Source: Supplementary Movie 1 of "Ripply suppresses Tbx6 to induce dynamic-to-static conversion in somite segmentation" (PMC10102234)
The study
The authors use zebrafish mutants, reporters, staining and mathematical modelling to ask how the segmentation clock (her1/her7), Tbx6, Ripply1/Ripply2 and Erk signalling interact in the presomitic mesoderm (PSM) when somite boundaries are set.

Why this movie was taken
It is the wild-type reference for a matching movie of a ripply1; ripply2 double mutant. The embryo carries a heterozygous knock-in that tags endogenous Her7, a clock protein, with three copies of Achilles, a fast-maturing YFP variant. The single greyscale panel shows Achilles fluorescence; brighter means more tagged Her7. The live, dechorionated embryo was embedded in low-melting agarose and filmed by light-sheet microscopy at 23.5 °C, 1 frame per min (207 frames, about 3.4 h if every frame is kept). No clock, scale bar or orientation label is printed; in the paper's kymograph of such recordings, posterior is on the left.

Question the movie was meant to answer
How does the Her7 signal change over time and along the anterior-posterior axis in a wild-type embryo, for comparison with the mutant?

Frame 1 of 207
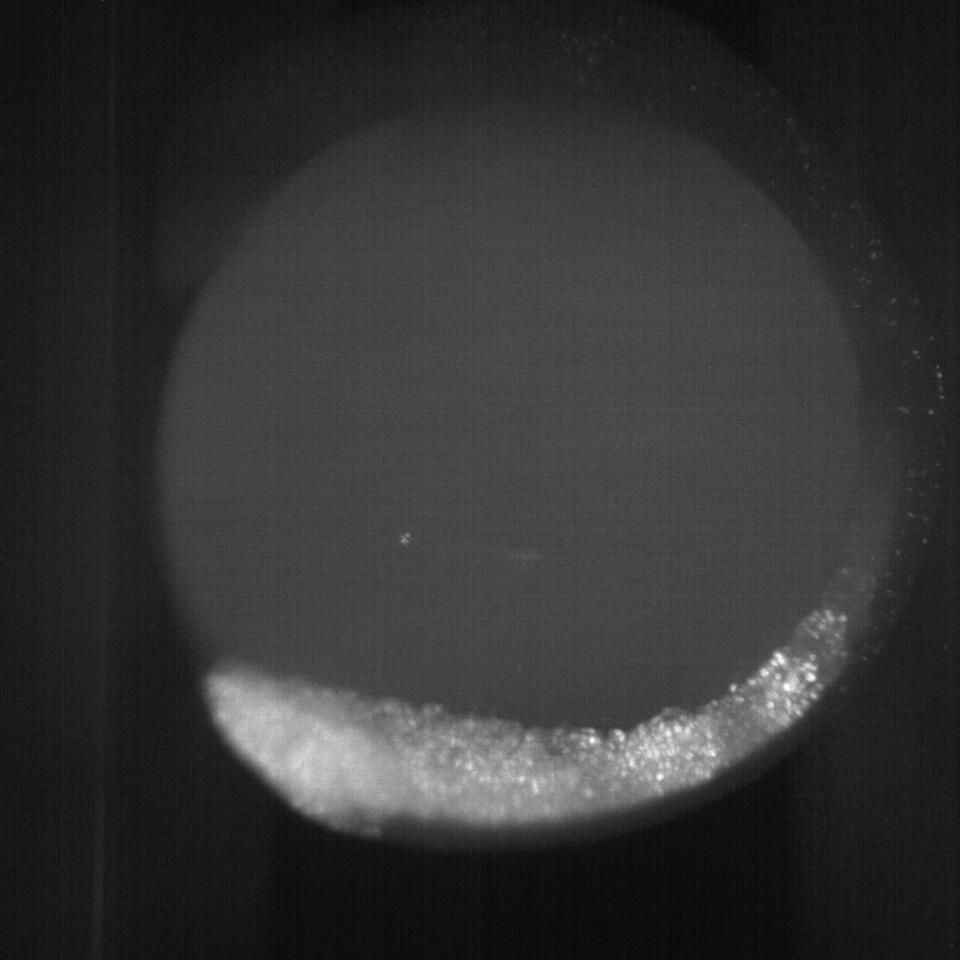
The presomitic mesoderm (PSM) of this embryo is caught with its segmentation clock at different phases along its length. The PSM curves around the large yolk, running from the tailbud, the blunt mass at its posterior end, toward the head.

From other work, each PSM cell makes Her1 and Her7, repressors that shut off their own genes. Delayed feedback and rapid turnover make their levels oscillate, while Delta-Notch signalling keeps neighbours in step. Oscillations slow anteriorly, so phase differences appear as waves that travel forward and narrow. Where the clock stops, Tbx6, Ripply and falling Erk activity help set the somite boundary. This wild-type recording tests how Her7 waves move and end when Ripply1/2 are present.

At this moment, tagged Her7 is high in the tailbud, where the signal is broad and smooth, probably partly because thick tissue blurs it. Further forward, the signal resolves into grainy, probably nuclear points, as expected for a transcription factor, grouped into bands separated by dimmer tissue. The two most anterior strong bands are compact, and beyond them Her7 drops sharply, consistent with cells leaving the oscillating state. One frame cannot show oscillation or direction; the next frames must.

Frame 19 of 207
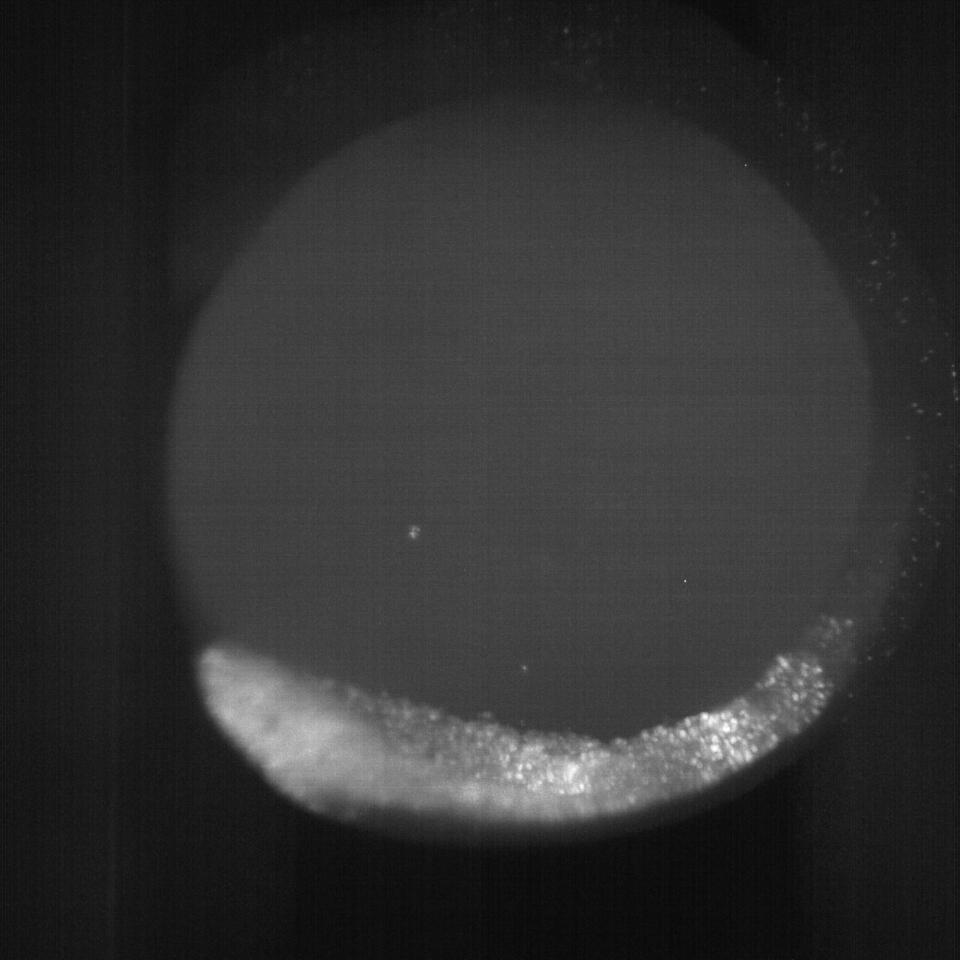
The clock is now visibly running: a Her7 wave travels forward through the PSM while the tailbud passes into a lower phase. The mid-PSM, diffuse at the start, gathers a strong band of Her7-positive nuclei within about 10 minutes, and this band then advances. The band ahead of it also shifts anteriorly and becomes more compact. Both move further than the slight drift of the whole embryo, so the wave is probably carried by successive cells reaching their Her7 peak, not by cells migrating.

The most anterior strong band behaves differently. It holds its place relative to the tissue and dims, and the faint nuclei in front of it fade further. This fits slowing oscillations, with Her7 being degraded faster than it is replaced as cells approach arrest; Ripply and Tbx6 themselves are not visible here. The tailbud dims modestly, consistent with Her1/Her7 repressing their own genes, but its return to high Her7 has yet to be seen.

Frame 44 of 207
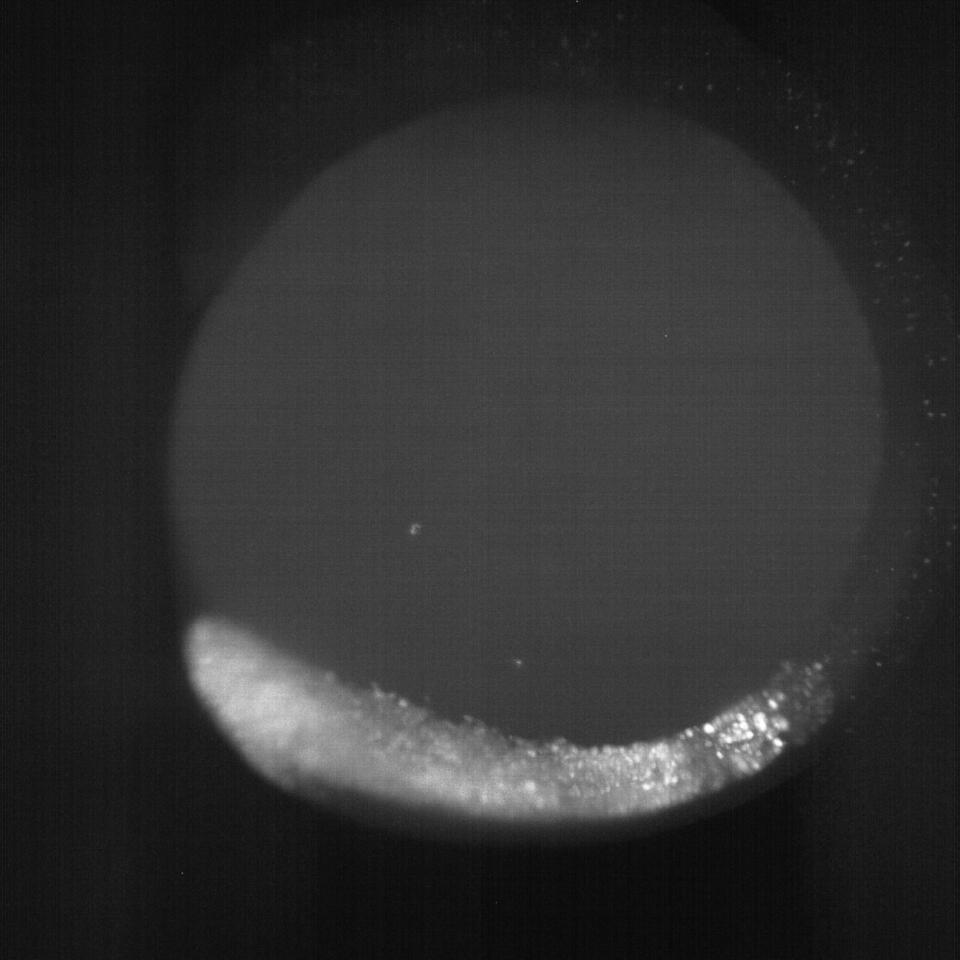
The clock now starts another cycle in the tailbud while the earlier waves slow down and finish anteriorly. The tailbud and the adjoining posterior PSM recover Her7, and the brighter zone spreads forward; the yolk's background stays steady, so this is not a general change in illumination. Her1/Her7 have probably decayed enough to release their own promoters, allowing fresh synthesis. This is the return to high Her7 that was missing earlier.

The mid-PSM wave keeps advancing and leaves dimmer cells behind it. The band ahead moves a much shorter distance but becomes compact and intense, with a steep anterior edge, as expected where oscillation slows. Its nuclei differ strongly in Her7 level, so neighbouring cells are not all equally high.

The former most anterior band has faded to scattered weak nuclei, and those in front have nearly vanished. Her7 is therefore being cleared there without a visible new peak, consistent with arrest, perhaps with Ripply's help. No somite boundary can be resolved yet.

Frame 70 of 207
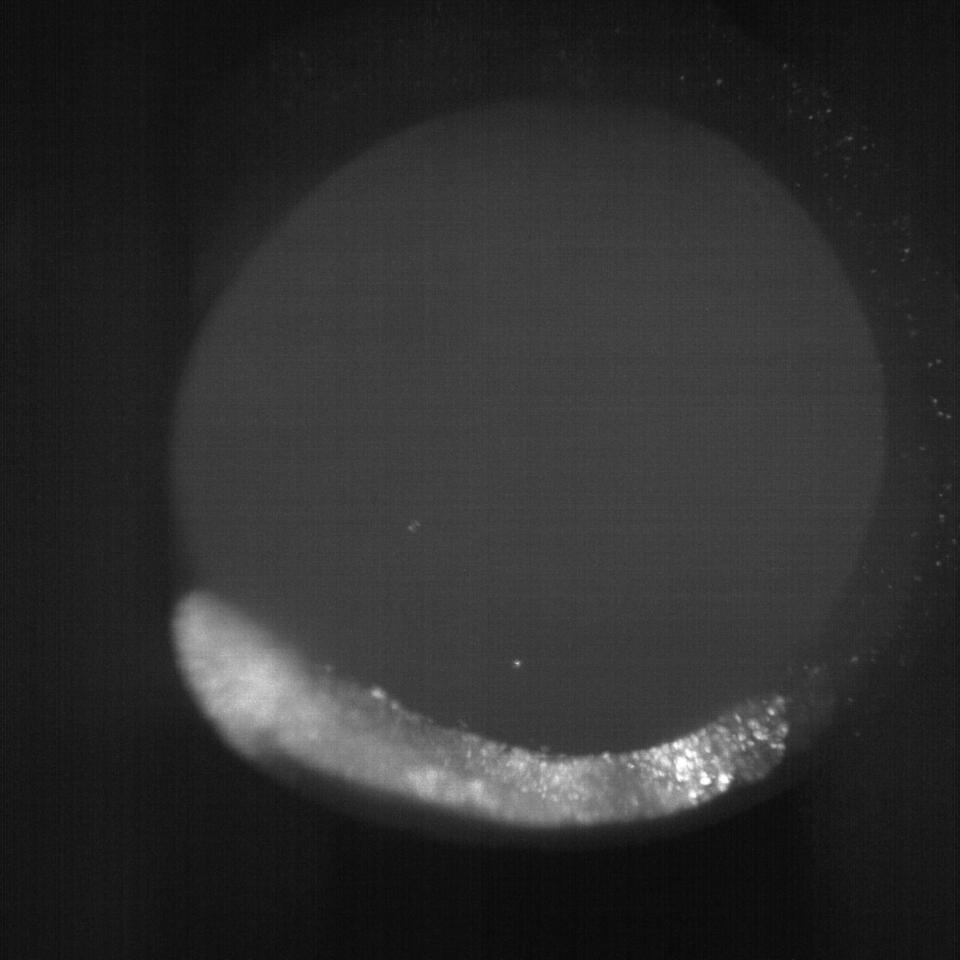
The clock repeats its anterior sequence one band further back, so bands are being retired from front to rear as new waves arrive. The intense band at the front in the last note dims over about 25 minutes to a mosaic of weak and a few still-bright nuclei, staying almost in place. Her7 loss is therefore uneven between neighbours, perhaps because cells stop synthesis or clear protein at slightly different times. The scattered nuclei ahead of it have all but vanished, so the front limit of Her7 has retreated toward the tail, leaving a fairly sharp edge. In other work, Ripply with Tbx6 helps end expression here.

The wave behind advances, then tightens into the brightest band, while the next gathers behind a deepening dim gap, where cells are probably in the repressed phase. The tailbud cycles too, but shallowly: it loses a little under a tenth of its signal by about frames 58–61, then recovers. That trough comes about 40 frames after the one near frame 18, so the tailbud appears to complete a clock cycle in about 40 min. Its tip extends along the yolk while the anterior PSM stays put, as expected for axis elongation; in zebrafish, much of this comes from PSM compaction and rearrangement rather than from newly added cells (PMC7612712).

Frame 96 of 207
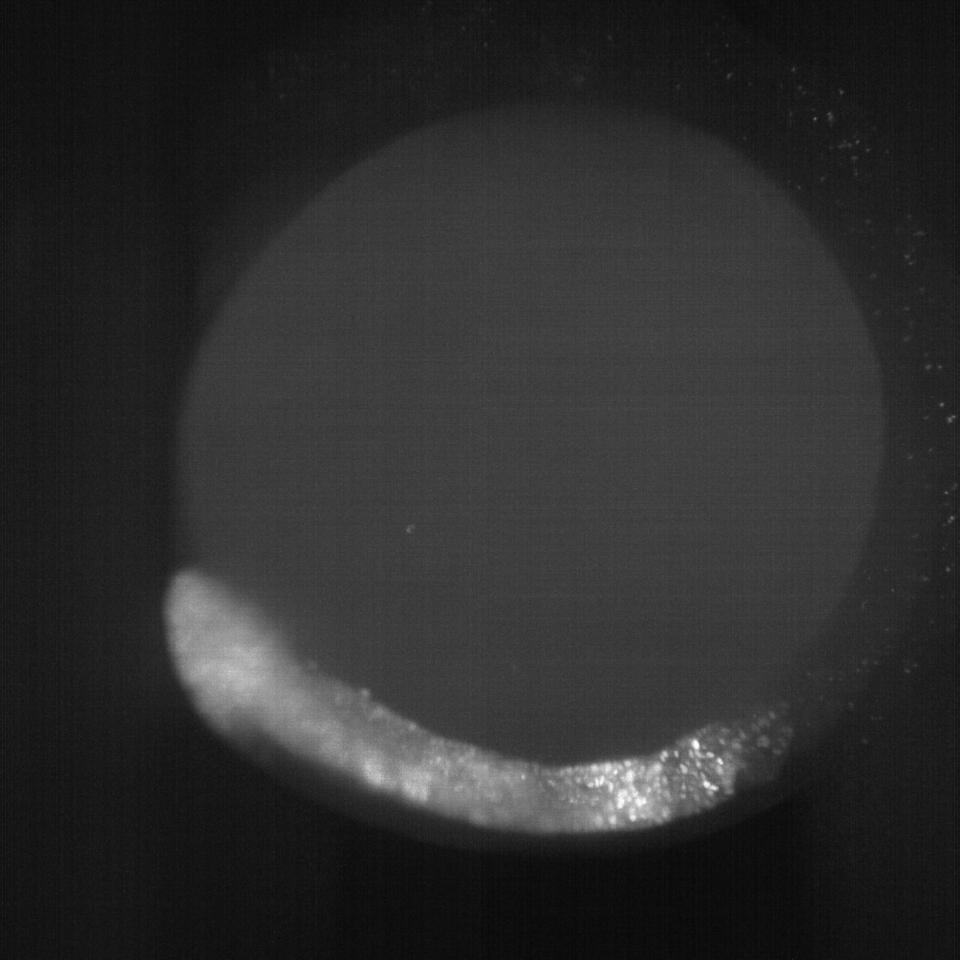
The clock is handing over from one anterior band to the next: an arriving Her7 wave closes on a band that no longer moves. The wave that was mid-PSM travels forward and tightens from a diffuse zone into a bright, grainy band, narrowing the gap ahead. The band in front holds its place and breaks into a mosaic, with a few very bright nuclei among dark neighbours. Its Her7 is probably being cleared cell by cell, since a travelling trough alone would dim neighbours more evenly. The group retired earlier is now barely detectable and shows no new peak, supporting arrest.

Posterior to the moving wave, Her7 falls, while a patch farther back, along the side away from the yolk, brightens again. This patch was already there at the start of the interval and does not travel, so it probably reports local cycling, perhaps in deeper tissue, rather than the next moving crest. The tailbud reaches a second shallow peak around frames 72–79, then loses about a tenth of its signal as Her1/Her7 repression probably returns. Its tip advances along the yolk while the yolk outline does not follow, strengthening the case for axis elongation over drift.

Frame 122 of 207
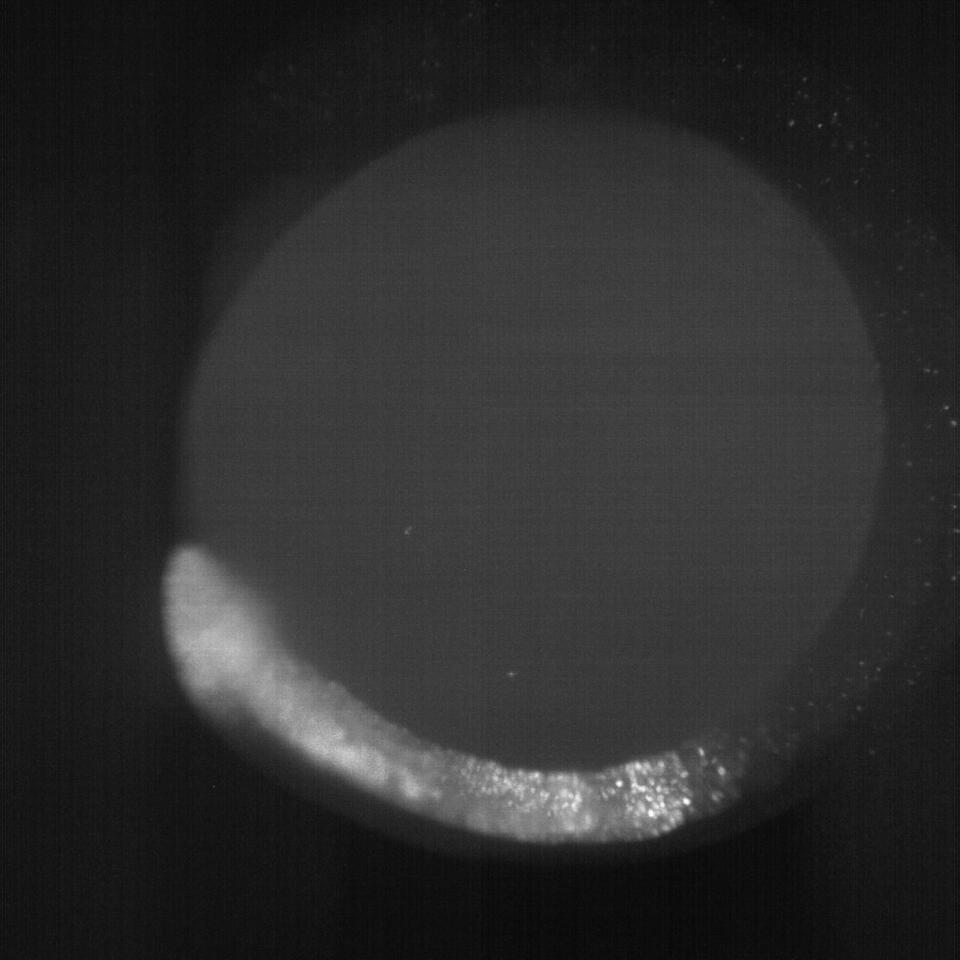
The clock completes another handover: the moving wave arrests as the new front band while the next one builds behind it. The leading band creeps forward only slightly, becomes compact with a steep anterior edge, and is brightest about midway. It then starts to break into bright and dark neighbouring nuclei, so its cells have probably begun losing Her7. The band ahead of it, already a mosaic, shrinks to a few isolated nuclei, moving the front limit of Her7 another step toward the tail.

Behind a dim gap, diffuse mid-PSM tissue gains Her7 and becomes a grainy band whose strongest part advances. Cells there are probably released from repression in sequence. The posterior PSM next to the tailbud brightens by roughly a sixth. The tailbud itself passes a trough around frame 100 and makes a small recovery of a few percent by about frames 115–119, again about 40 frames after its previous peak. Its swing is therefore much smaller than that of the bands, as if its cells reach only low peaks or their signals blend. Its tip keeps extending. The stationary posterior patch does not follow the crest; the new band arises just ahead of it.

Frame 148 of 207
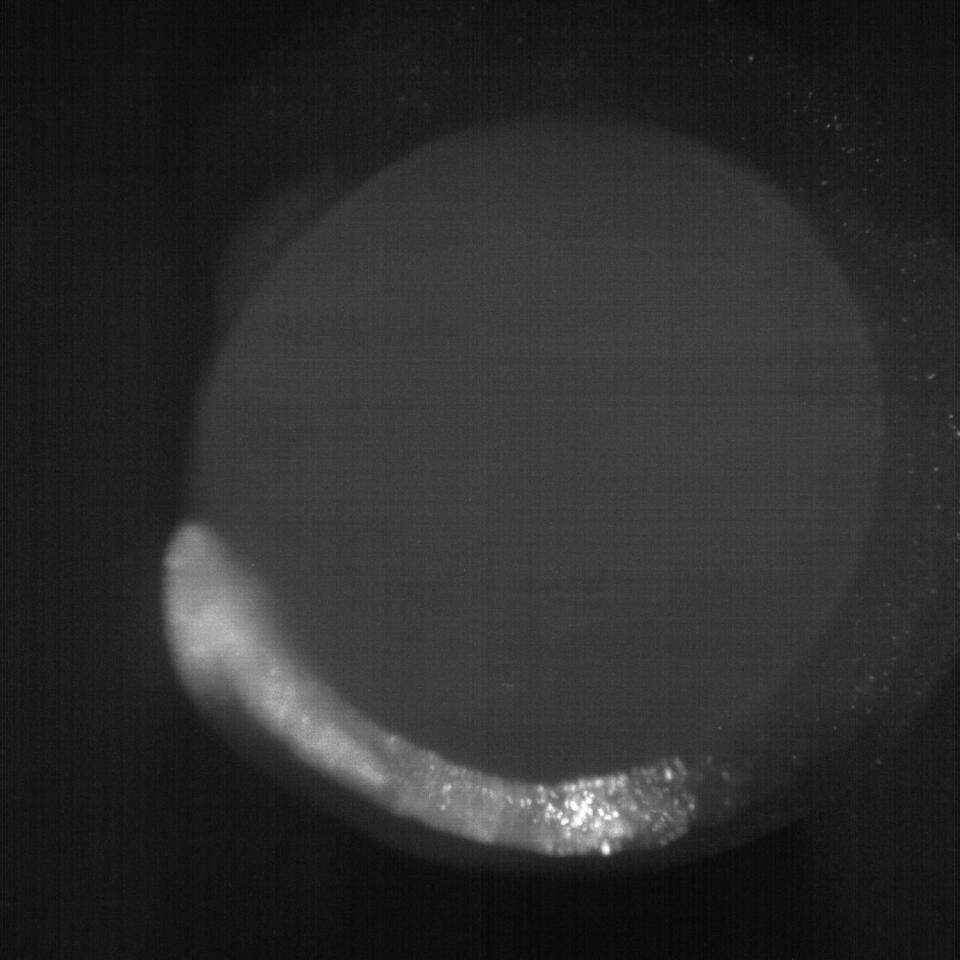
The clock carries out another handover: a wave of high Her7 arrives at the anterior PSM and arrests there while the band ahead is cleared. The advancing band gains Her7, tightens and closes the gap over about the first 15 minutes. It then nearly stops and becomes the brightest group, as expected where oscillation slows. The former front band stays put and loses Her7 unevenly, leaving a dim mosaic with a clean anterior edge. The isolated nuclei beyond it are nearly gone, with no new peak, again fitting arrest; Ripply probably contributes but is not visible.

Behind the wave, mid-PSM cells drop into a broad trough, probably through Her1/Her7 repression and protein turnover. A few nuclei there become distinct near the end, perhaps the start of the next rise. The stationary posterior patch loses its foremost part early, then keeps a sharp anterior end while this tissue cycles, so it may be a separate, deeper tissue or out-of-focus signal. The tailbud sinks to its lowest level so far around frames 137–142, about 40 frames after the trough near frame 100, then begins to recover. Its tip keeps extending along the yolk.

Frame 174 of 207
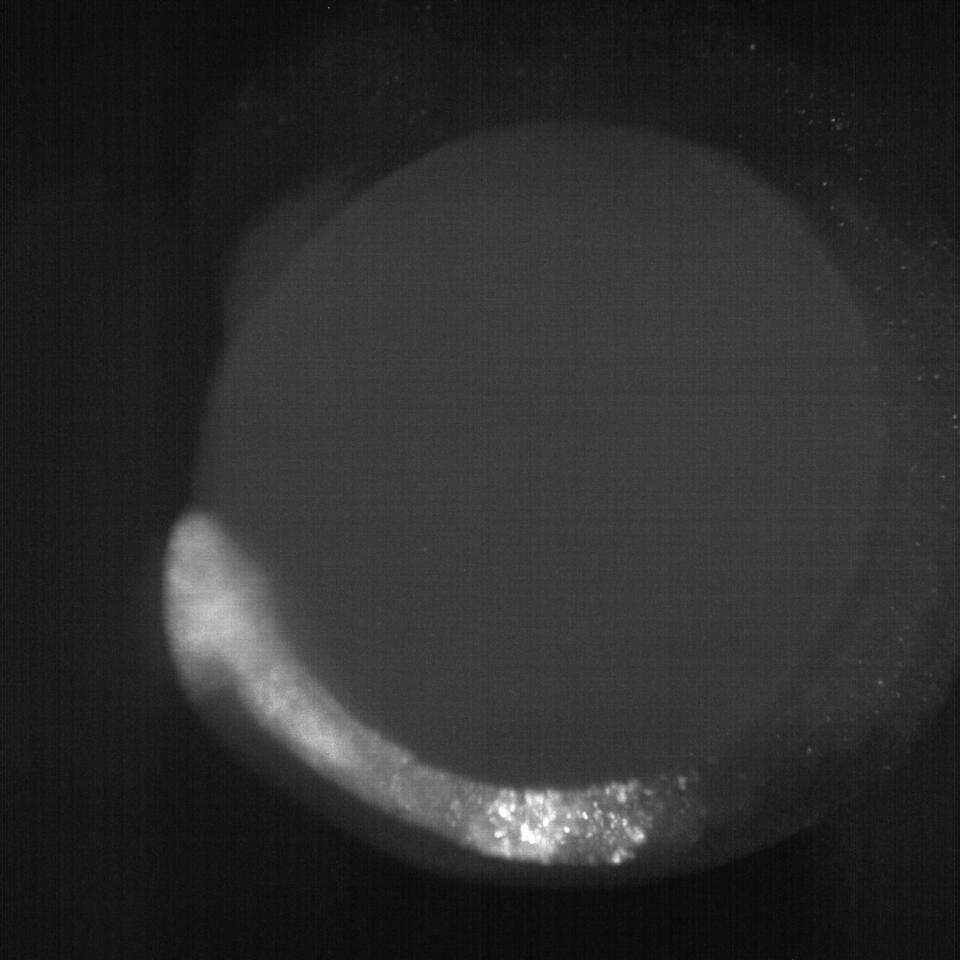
The clock delivers its next wave, so the rise I suspected in the mid-PSM was real. Scattered nuclei there gain Her7 first, merge into a grainy band within about 13 frames, and then the band advances, tightens and becomes the brightest group. Cells behind it fall into a smooth trough, probably through renewed Her1/Her7 repression and turnover.

The previous bright band holds its place and breaks into a mosaic, and the older mosaic ahead shrinks to a few nuclei without a new peak. Bright band, mosaic and remnant again line up as before, one band further back. The earlier arrangement most like this one is near frame 136, so one handover takes about 38 min. This is close to the roughly 40 min between tailbud troughs, as expected if one wave leaves the tailbud for each band that arrests.

The posterior patch dims at its anterior end and loses its sharp limit. That weakens my suggestion of a separate tissue or out-of-focus signal; at least its anterior part may be cycling PSM. The tailbud continues its recovery, gaining nearly a tenth by about frames 160–168, and then levels off. Its tip extends more slowly than before.

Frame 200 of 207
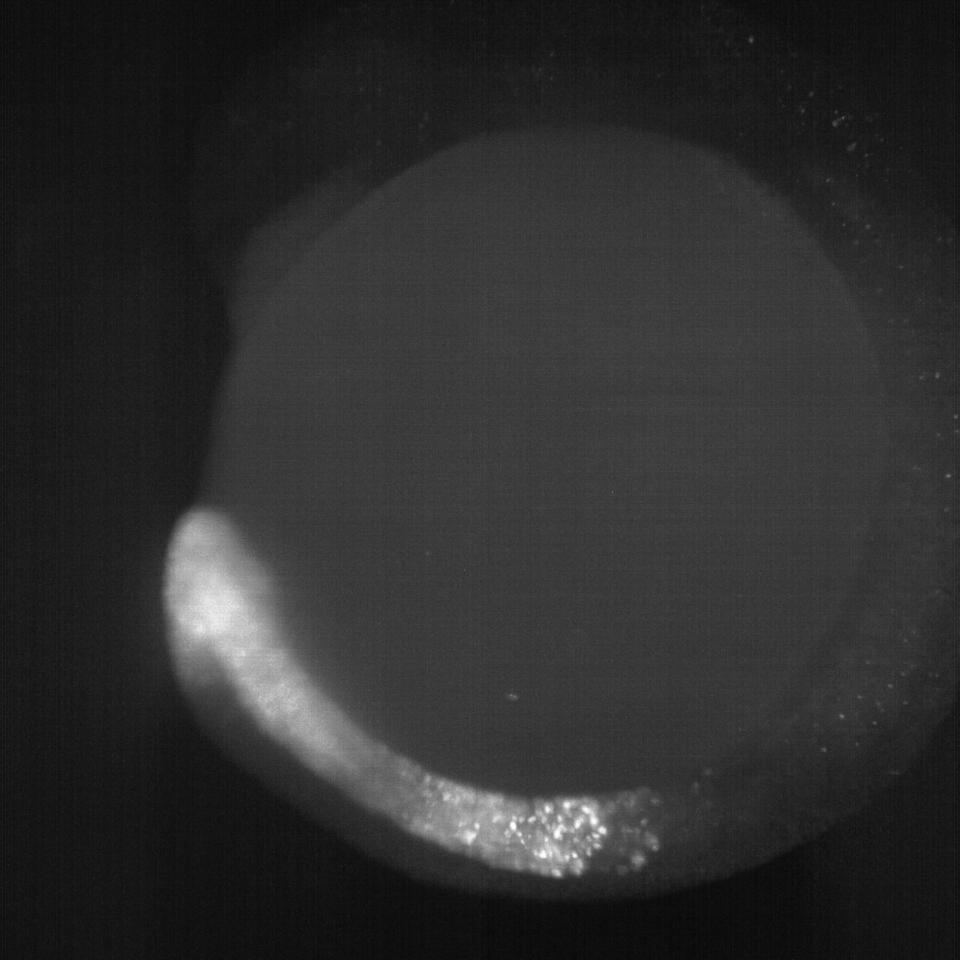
The clock starts another handover but has not finished it. Mid-PSM cells behind the front band leave their trough: nuclei become distinct around frames 183–187, then build a grainy band that closes the gap ahead. These cells are probably escaping Her1/Her7 repression together.

The front band creeps forward only slightly, little more than the tissue itself moves, and loses its solid core, leaving very bright nuclei beside dark ones. The mosaic ahead thins to weak nuclei with no new peak, so clearance again looks cell by cell, as expected at arrest.

The older band is still brightest, so the layout at frame 174 has not yet recurred. The present layout best matches frame 160, one band further back, which again gives a cycle of about 40 min.

From about frame 180 the whole tailbud, tip included, gains Her7, and the adjoining PSM follows. The tailbud brightens by about a fifth, more than in any earlier cycle. The timing fits the next clock cycle, but the unusual size may also reflect tissue thickening as the tail changes shape. Meanwhile the posterior patch dims at its anterior end, again supporting cycling tissue there. The tailbud tip barely extends beyond drift in this interval.

